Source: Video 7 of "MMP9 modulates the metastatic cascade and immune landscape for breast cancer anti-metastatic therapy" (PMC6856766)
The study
The authors use MMTV-PyMT mice, which develop mammary tumors, to study the proteases MMP2 and MMP9 in early metastasis. They test SDS3, a monoclonal antibody made to bind and block the activated forms of both enzymes.

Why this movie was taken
It is part of the work on where SDS3 goes in the body. It is intravital confocal microscopy of the primary tumor in a living MMTV-PyMT; ACTB-ECFP mouse, injected i.v. with VO-PyMT-GFP-Luc tumor cells and SDS3-HyLite 555. Red is SDS3. Blue is probably ECFP, driven by the beta-actin promoter. Green is not explained in the caption; it could be the GFP of the injected cells or a c-fms-EGFP myeloid reporter (unsure). The time of antibody injection relative to the first frame is not stated for this movie. Single panel, 300 frames; the printed clock runs from 0 to about 5 h 46 min (about 70 s per frame on average). Scale bar 100 µm.

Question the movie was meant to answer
Where is the labelled antibody found in the primary tumor, and does its distribution change over time?

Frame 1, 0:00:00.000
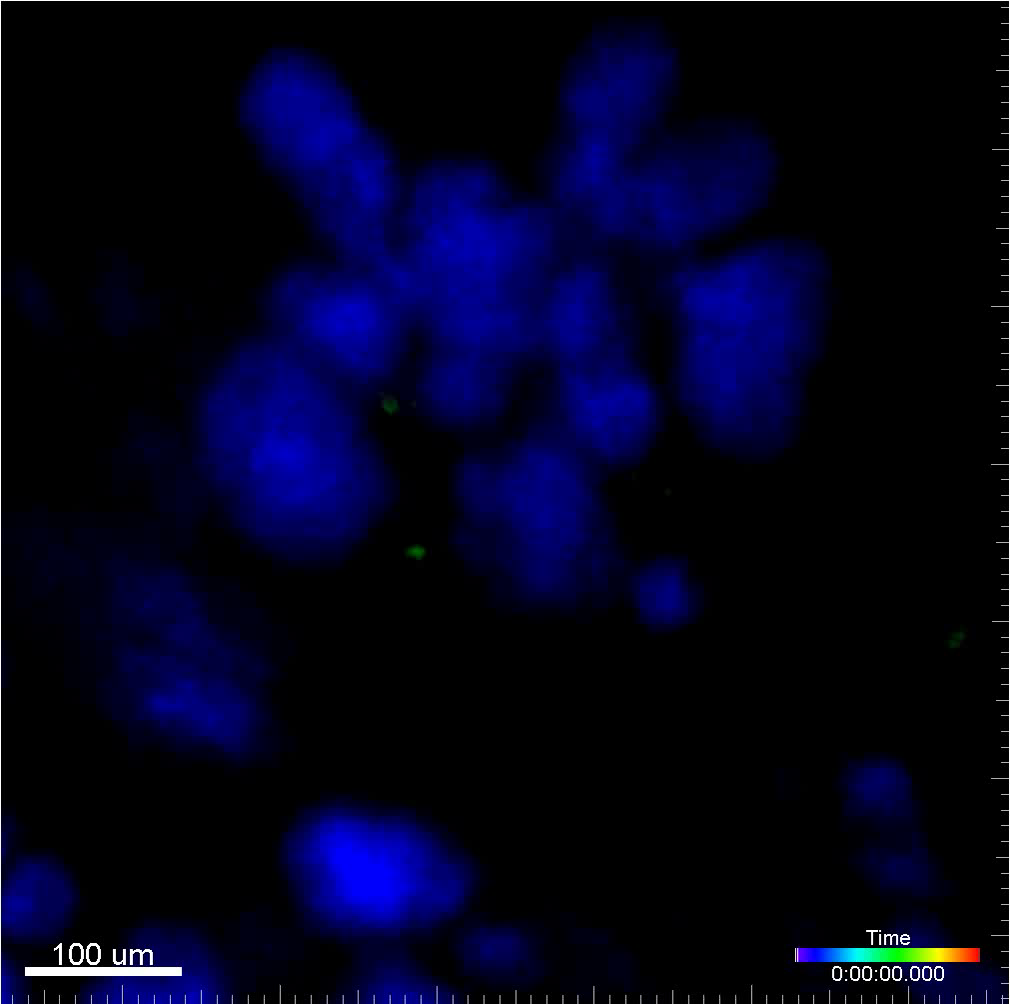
The PyMT oncoprotein drives mammary epithelium to grow as packed lobules of carcinoma cells, fed by vessels running through a stroma of fibroblasts, matrix and myeloid cells. The ECFP, probably from the beta-actin promoter, picks out these lobules: rounded, sometimes branching masses about 40 to 120 µm across, each far too large to be one cell and so a nest of many. The dark spaces between them are probably stroma and vessels, whose cells express too little ECFP to show or lie out of focus.

In that stroma, macrophages and neutrophils are known from other work to be major sources of MMP9, while fibroblasts supply much of the MMP2. Both enzymes are secreted as inactive proenzymes and, once activated, cleave matrix. SDS3 should bind only the activated forms, but to do so it must first leave the blood, a slow step for a full-size antibody.

At this moment no SDS3 signal is visible in lobules or stroma, so the antibody has either not arrived or is too dilute to detect. A few GFP-positive bodies about 10 µm across, the size of single cells, sit between or away from the lobules. That position suits stromal myeloid cells, though injected tumor cells remain possible.

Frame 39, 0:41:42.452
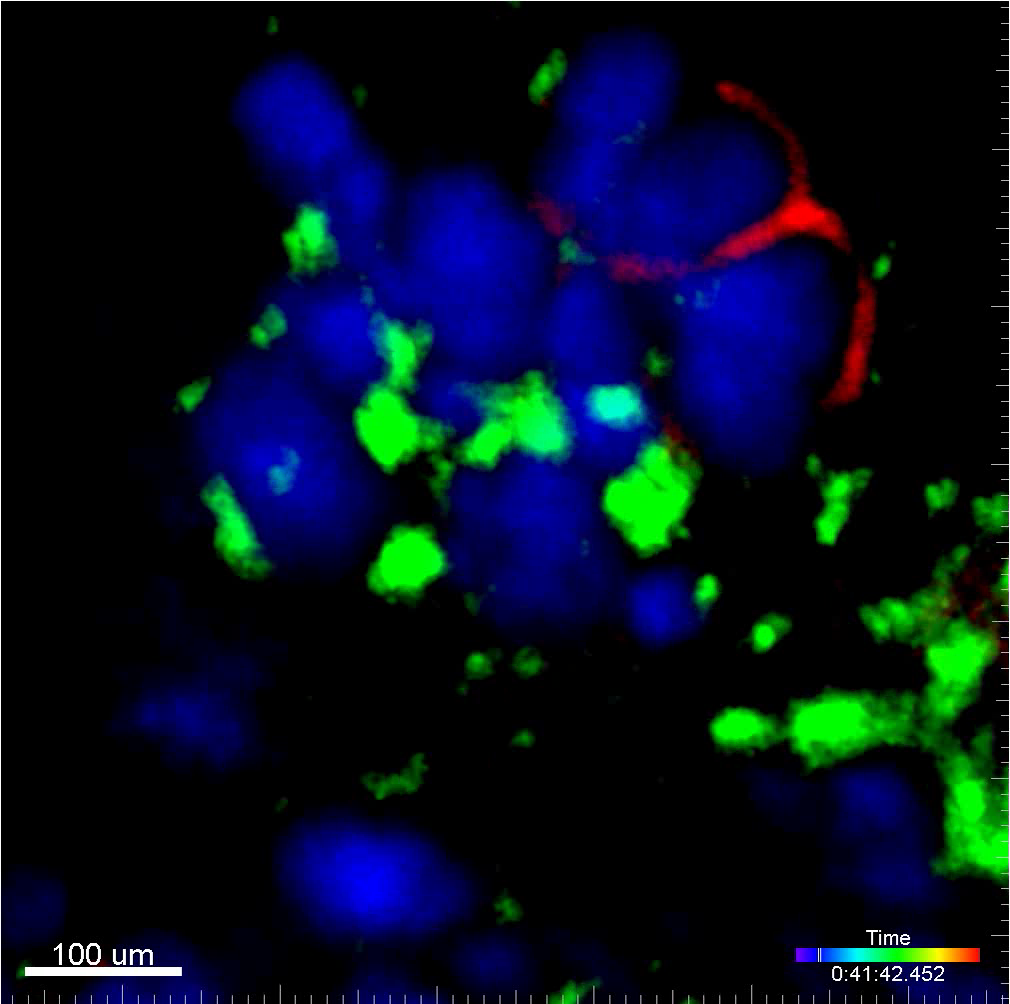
SDS3 enters the tumor's blood supply in one step: undetectable at 12 min, it appears at 13 min and by 14 min fills a sharp, branching tube that forks and curves around the lobules, as a perfused vessel would. This suits an i.v. bolus given at about that time. The tissue dimmed briefly near 6 and 12 min, but the adjoining lobule was equally bright at 9–11 min without any SDS3, so refocusing alone is an unlikely cause. The antibody then stays largely confined to vessels, apart from a faint haze at the edge of the field. That suits a large IgG held back by endothelium and reports circulation, not yet binding to active MMPs. The vessel dims by about a third by 42 min, through plasma loss or slight focal drift.

The GFP-positive stromal cells appear over the first 9–11 min, before SDS3, then brighten and widen in place while the ECFP lobules hold steady. Growth without migration, too fast for new GFP synthesis, suggests slow focal drift or uptake of some other label, not a response to SDS3. Patches up to about 50 µm wide are probably cell groups, so the small bodies noted earlier, two at these same sites, were likely only parts of them.

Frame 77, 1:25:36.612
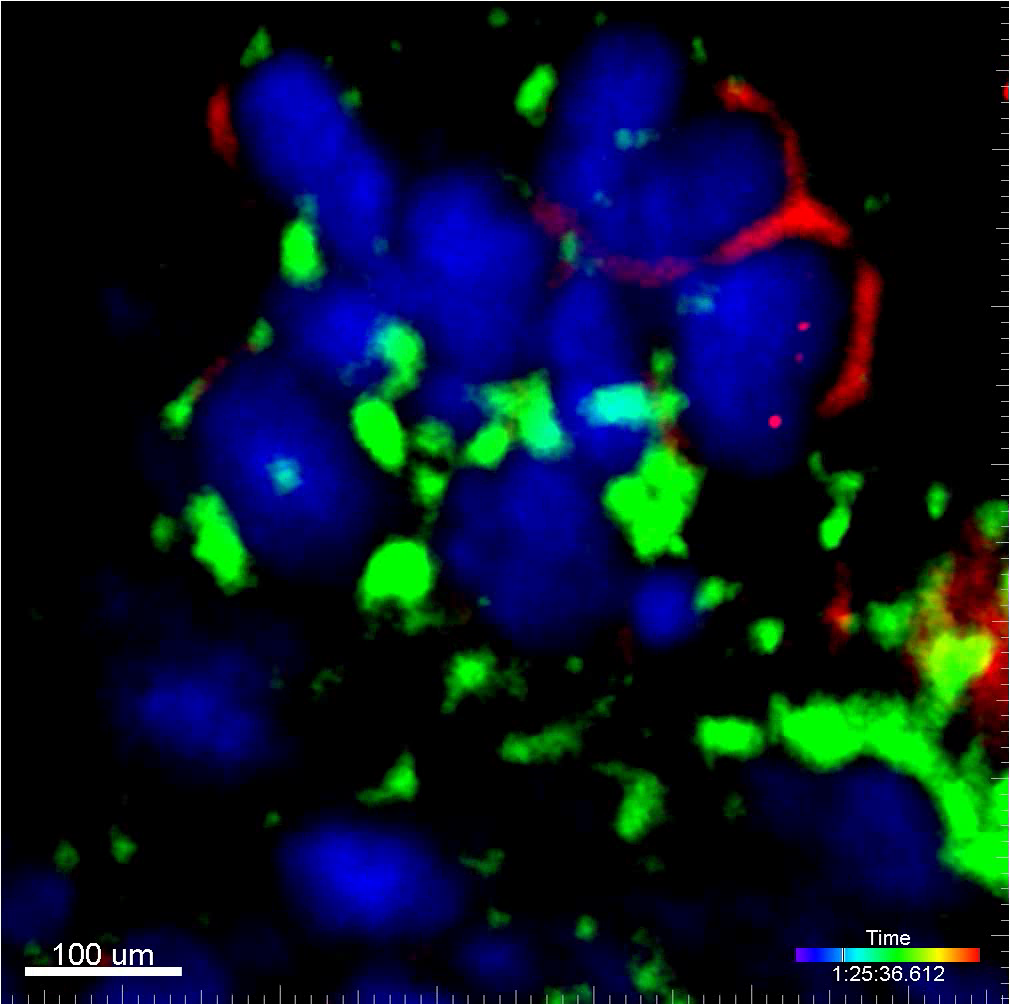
SDS3 is no longer confined to sharp vessels: it is probably leaking from abnormal tumor vessels into one stromal region and building up there. Among the large group of green-positive cells at the edge of the field, the faint haze present at 42 min spreads and brightens from about 52 min, and by 1:26 it overlaps part of one cell group. Phagocytic uptake or binding to active MMPs could retain it, though overlap in depth would look the same. The forked vessel goes on fading, to about half its 42-min signal near 1:03, then recovers by 1:26. Antibody lost to tissue would not return to the plasma so quickly, so this dip is probably focal, and leakage still appears local.

A curved SDS3 streak, probably another vessel, also emerges beside a distant lobule. Small SDS3 spots, under 10 µm, appear over the lobule next to the fork. One persists there from about 0:57; they may be antibody aggregates or labelled cells, while the lobule's bulk stays negative.

More green-positive stromal cells emerge in place and a band fills in along a lobule, again without migration, as slow focal drift would produce.

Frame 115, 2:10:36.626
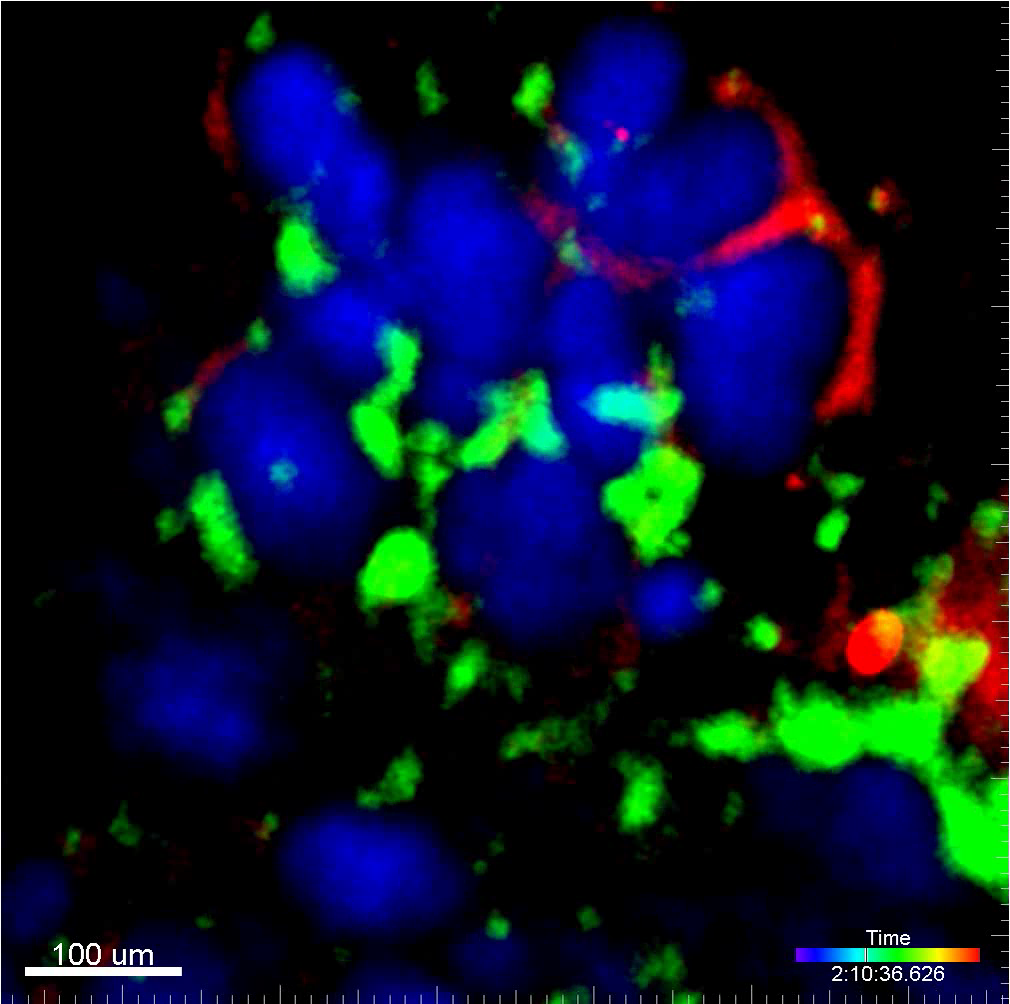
SDS3 is still mostly in the blood, but labelled bodies, probably leukocytes, now begin to move through the tissue. At 1:34 one about 20 µm wide appears beside the forked vessel and apparently reaches the fork by 1:41, at roughly 9 µm/min. Two small spots then lie over the adjoining lobule. One leaves across the lobule's margin by 1:51, nearly fades near 1:57, and probably the same body reaches a small GFP-positive cell at 2:00. Between 2:04 and 2:11 it emerges beyond that cell as an intense oval, about 30 by 40 µm, and heads toward the leaky region at about 7–10 µm/min. Directed travel past several structures argues against fixed deposits or debris. Its apparent width grows about fourfold within minutes, too fast for cell growth, so depth and display saturation probably set the size.

The forked vessel stays filled, and the local haze among the GFP-positive cells rises more slowly than before. By 2:11 faint SDS3 patches also lie beside several GFP-positive cells elsewhere, as slow leakage followed by uptake or binding to active MMPs could produce. The lobules' bulk remains negative, and most GFP-positive groups hold their places, suggesting resident stromal cells.

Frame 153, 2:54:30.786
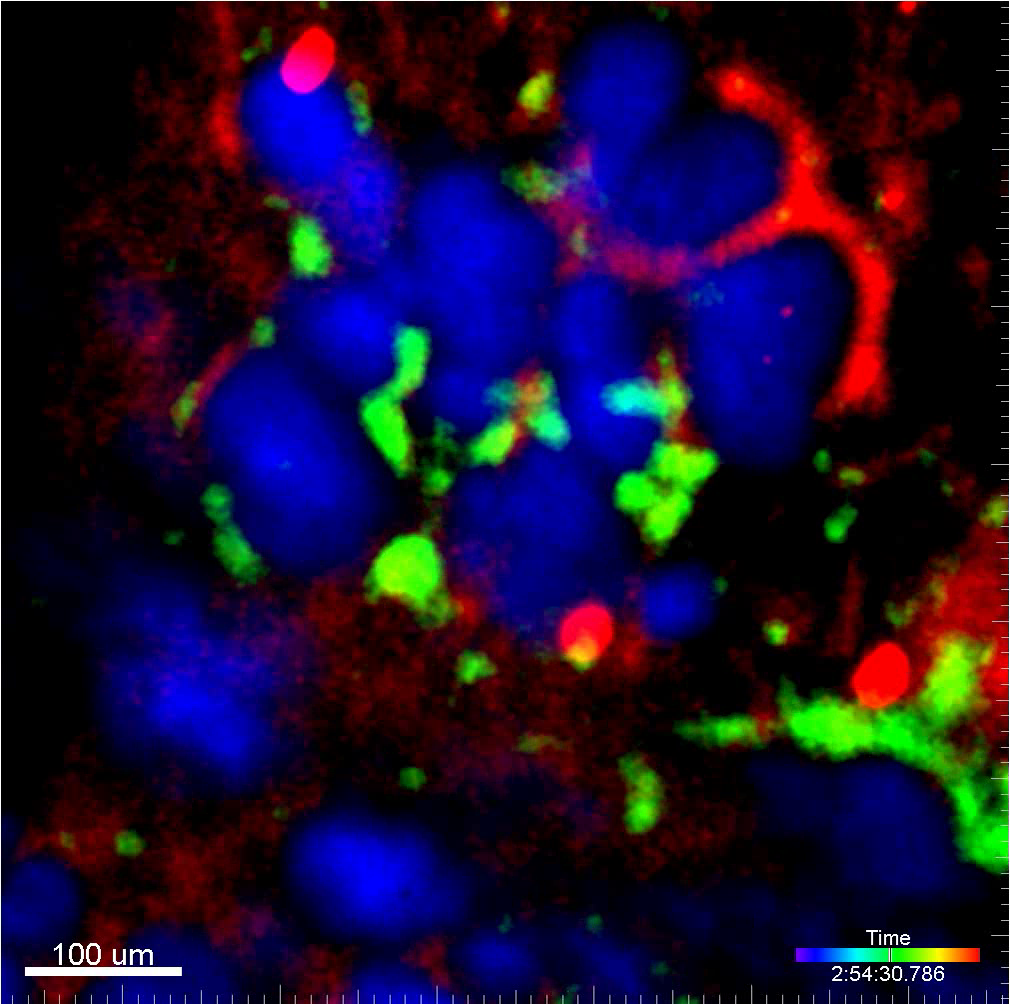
SDS3 is now escaping the blood across much of the stroma, and some of it is travelling with moving bodies that are probably cells. The forked vessel stays filled, while from about 2:30 a faint, patchy haze spreads between the lobules and overlies parts of a few. This fits slow IgG leakage through tumor vessels; retention by active MMPs remains possible.

A second body follows the first one's route. It slips off the same lobule, touches the same small GFP-positive cell at 2:13 and swells to about 33 µm by 2:18. It then travels about 180 µm past the small lobule to the central one at 5–7 µm/min, slowing below 4 µm/min from 2:44. A repeated, directed path suits leukocytes on a shared track. In the open it carries no GFP signal, so it is unlikely to be a GFP-positive injected tumor cell. The first oval reaches the GFP-positive band by 2:15 and lingers along it until 2:48; a third body reaches an upper lobule. They may be myeloid cells that bound or engulfed SDS3; saturation or smoothing may enlarge them.

GFP-positive groups shrink in place, favouring focal change or bleaching.

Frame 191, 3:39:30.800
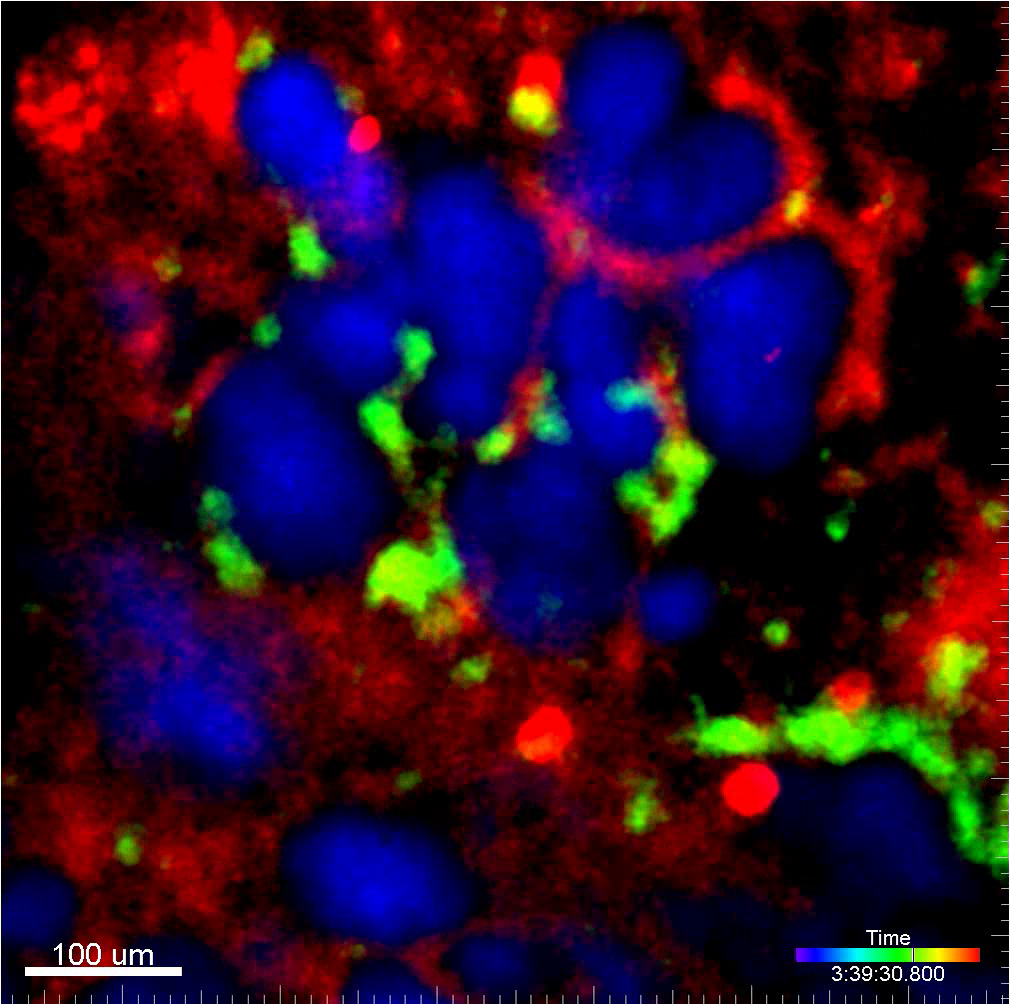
SDS3 is now permeating the stroma more heavily, while the lobules' bulk still excludes it. Haze brightens around the distant vessel streak and below the central lobules, and thin SDS3-positive seams sharpen between lobules, probably capillaries or stromal septa that carry leaked antibody. Between 3:32 and 3:39 a clumpy patch about 60 µm wide appears beyond the streak; cells retaining SDS3, a focal leak or a change of depth are possible. The forked vessel stays filled. From 3:29 its brightness dips and recovers within minutes, too fast for antibody leaving the blood, so these dips are probably focal.

The SDS3-laden bodies keep moving like leukocytes. The one from the GFP-positive band crosses it between about 3:05 and 3:16 at 4–7 µm/min, moves on, then turns back by 3:31; that reversal argues against passive drift. A smaller body stays at the band. The one beside the central lobule lingers until about 3:24, then enters hazy stroma at up to about 12 µm/min, and another settles against a GFP-positive cell. Contact or transfer between cells is possible, but overlap alone cannot show it.

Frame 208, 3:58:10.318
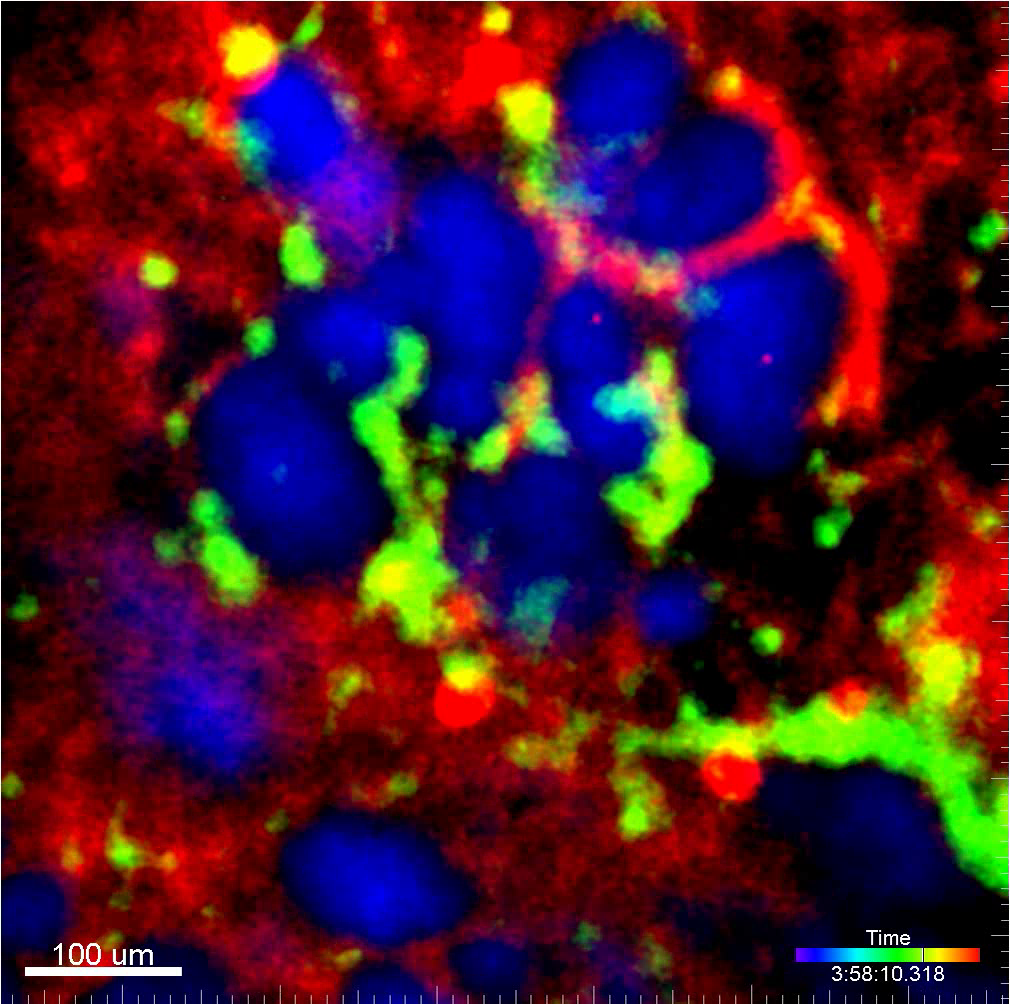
The SDS3-laden bodies go on moving like leukocytes while leaked antibody thickens in the stroma and the lobules' bulk still excludes it. One body strays about 40 µm away from the central lobules by 3:46, at up to about 12 µm/min, then reverses and by 3:58 reaches a small GFP-positive cell below a large group. Another crosses a lobule's tip at roughly 5 µm/min and ends overlapping a GFP-positive cell; the one near the band only dithers before touching it. Arrival at such cells suggests attraction or contact, but they are common enough for chance encounters.

The clumpy patch fills in until 3:54, then vanishes within about a minute. That is too fast for cells crawling away at these speeds or for a leak to clear, so it probably left the imaged depth. GFP-positive signal also rises nearly everywhere from about 3:51, even along the vessel and over lobules. Such synchrony suggests a focal or detection change rather than recruitment, and argues against steady bleaching. Part of the steep rise in stromal haze over the same minutes may share this cause. The forked vessel stays filled.

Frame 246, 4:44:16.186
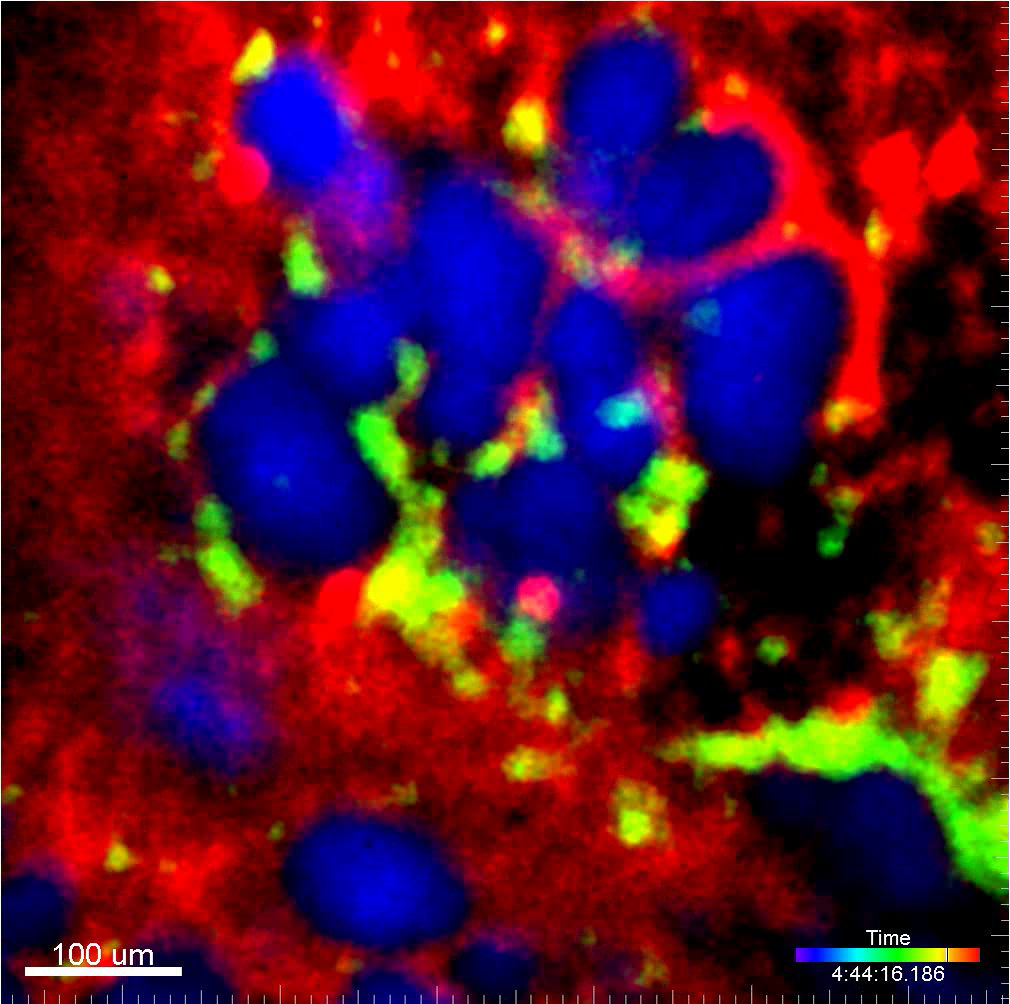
Two SDS3-laden bodies now switch from crawling to lingering beside GFP-positive cells at the lower edge of the central lobules, as leukocytes do when they meet an adhesive or signalling partner. One leaves the small GFP-positive cell by 4:05, so that contact was brief, then turns toward the large GFP-positive group at roughly 5–11 µm/min and stays beside it from 4:19. The other leaves the band and covers about 160 µm by 4:29, then hovers at a GFP-positive cell overlapping the lobule's margin. Pausing for 15–25 min makes chance passing less likely, but neither antibody transfer nor entry into the lobule can be established. A third body shuttles around an upper lobule.

Bright patches beyond the forked vessel come and go, from 4:03 to 4:08, again near 4:13, and as a pair in a single image at 4:44. They are too fleeting to count as a leak and may be labelled bodies passing through the imaged depth, or artefact.

SDS3 haze below the lobules stops thickening and levels off from about 4:07, while the vessel stays filled and the lobules' bulk remains negative. Leakage into this stroma may now be balanced by clearance. GFP-positive signal peaks near 4:05, then shrinks in many places, supporting a focal or detection change.

